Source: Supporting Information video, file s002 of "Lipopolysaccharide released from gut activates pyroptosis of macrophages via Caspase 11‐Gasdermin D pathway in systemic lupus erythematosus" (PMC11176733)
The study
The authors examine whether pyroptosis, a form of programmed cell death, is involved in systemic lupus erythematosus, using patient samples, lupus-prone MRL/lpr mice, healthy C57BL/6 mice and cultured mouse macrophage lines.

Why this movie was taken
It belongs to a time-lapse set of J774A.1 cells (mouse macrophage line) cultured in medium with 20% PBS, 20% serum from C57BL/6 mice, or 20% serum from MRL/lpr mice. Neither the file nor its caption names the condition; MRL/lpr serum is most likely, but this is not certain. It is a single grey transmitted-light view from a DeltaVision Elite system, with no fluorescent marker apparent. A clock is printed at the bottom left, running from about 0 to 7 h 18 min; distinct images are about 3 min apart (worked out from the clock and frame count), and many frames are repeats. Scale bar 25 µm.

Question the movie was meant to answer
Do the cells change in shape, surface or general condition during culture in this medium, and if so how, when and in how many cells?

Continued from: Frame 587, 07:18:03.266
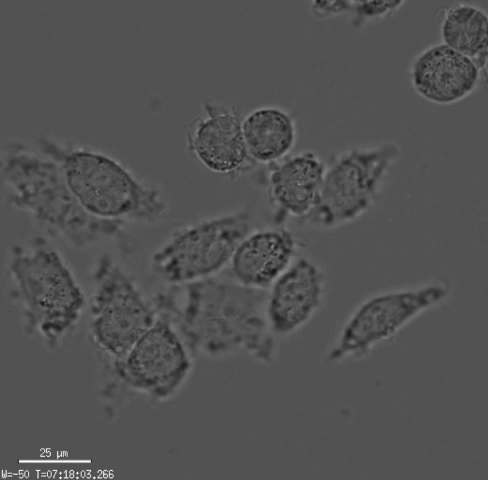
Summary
J774A.1 macrophages hold their shape through a balance between actin-driven protrusion, actomyosin tension and adhesion to the dish. Here that balance keeps shifting from cell to cell. Most cells start as smooth spindles or ovals. From about 18 min their edges fold and knob, probably mainly by ruffling, and from about 3 h several cycle between spread and compact forms within minutes. One rounded cell cleaves into lobes at 1 h 45 min to 1 h 54 min, resolves into two touching bodies by 2 h 27 min, then rejoins between 3 h 18 min and 3 h 45 min and re-spreads as one, most likely a failed division.

Some change lasts. The central spindle draws in its long process by 4 h 03 min, is an oval about 1.5 times as long as wide by 5 h 06 min, is nearly round by 5 h 48 min and stays so, with a ratio of about 1.05 at 7 h 18 min. The lower of the upper-right pair also rounds, and many margins end rougher than they began. The cells fully in view keep a bounded, granular body. A pale, balloon-like outline at the right edge, seen from 6 h 24 min, collapses to a granular remnant between 7 h and 7 h 03 min.

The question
Yes, the cells change, and the movie shows this clearly. Surface activity begins within 20 min and involves most of about eighteen cells; compare 0 h with 3 h 45 min and 7 h 18 min. Most shape changes are reversible, but at least two cells round up and stay round, perhaps through weakened adhesion, early injury or approaching mitosis. No cell fully in view visibly balloons or empties; the edge outline is the only sign of probable lysis. On general condition the answer is partial. In other macrophages gasdermin leakiness stops movement and brings swelling (PMC5682879), so continued ruffling argues against it in the motile cells, but slight or repaired pores would be invisible. Contrast rises in all three recordings of the set, so darker granules alone say little.

On cause, the set helps. In one companion recording (file s003) at least seven cells turn pale, show a sharp nucleus or push out thin balloons, the first by about 1 h 30 min. In the other (s001) cells ruffle and some round, but none fully in view balloons. This movie resembles the second. It is therefore more likely a control, perhaps healthy-mouse serum, than lupus serum. That is an inference from appearance and file order, since no file names its condition.

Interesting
One macrophage apparently cleaves into three, then both furrows regress (1 h 45 min to 3 h 45 min). This could yield a multinucleate cell; in a mammary epithelial line, failed cytokinesis during or after three-way mitosis gives polyploid cells (PMC13325660). I am fairly confident of the rejoining, less so of mitosis. Histone and membrane reporters would show the chromosomes and the bridge; counting failures in each medium would test any link.

The central spindle and the lower upper-right cell round persistently, while cells lower in the group keep spreading. The spindle leaves a thin fibre behind and does not swell, which favours lost adhesion, but approaching mitosis or early injury is possible. The rounding is clear, its cause uncertain. Paxillin and histone reporters with a membrane-impermeant DNA dye would separate these.

Ring-like bodies come and go, in the central oval around 5 h 06 min and at the wedge cell's tip at 5 h 57 min and again at 6 h 09 min, while a cluster of dark and bright bodies persists at one pole of the small central cell from 6 h 36 min to the end. They could be macropinosomes, which would suggest active uptake of medium, but the recurring tip looks more like a folded ruffle. My confidence is low to moderate. Fluorescent dextran uptake, with and without the macropinocytosis inhibitor EIPA, would test this.

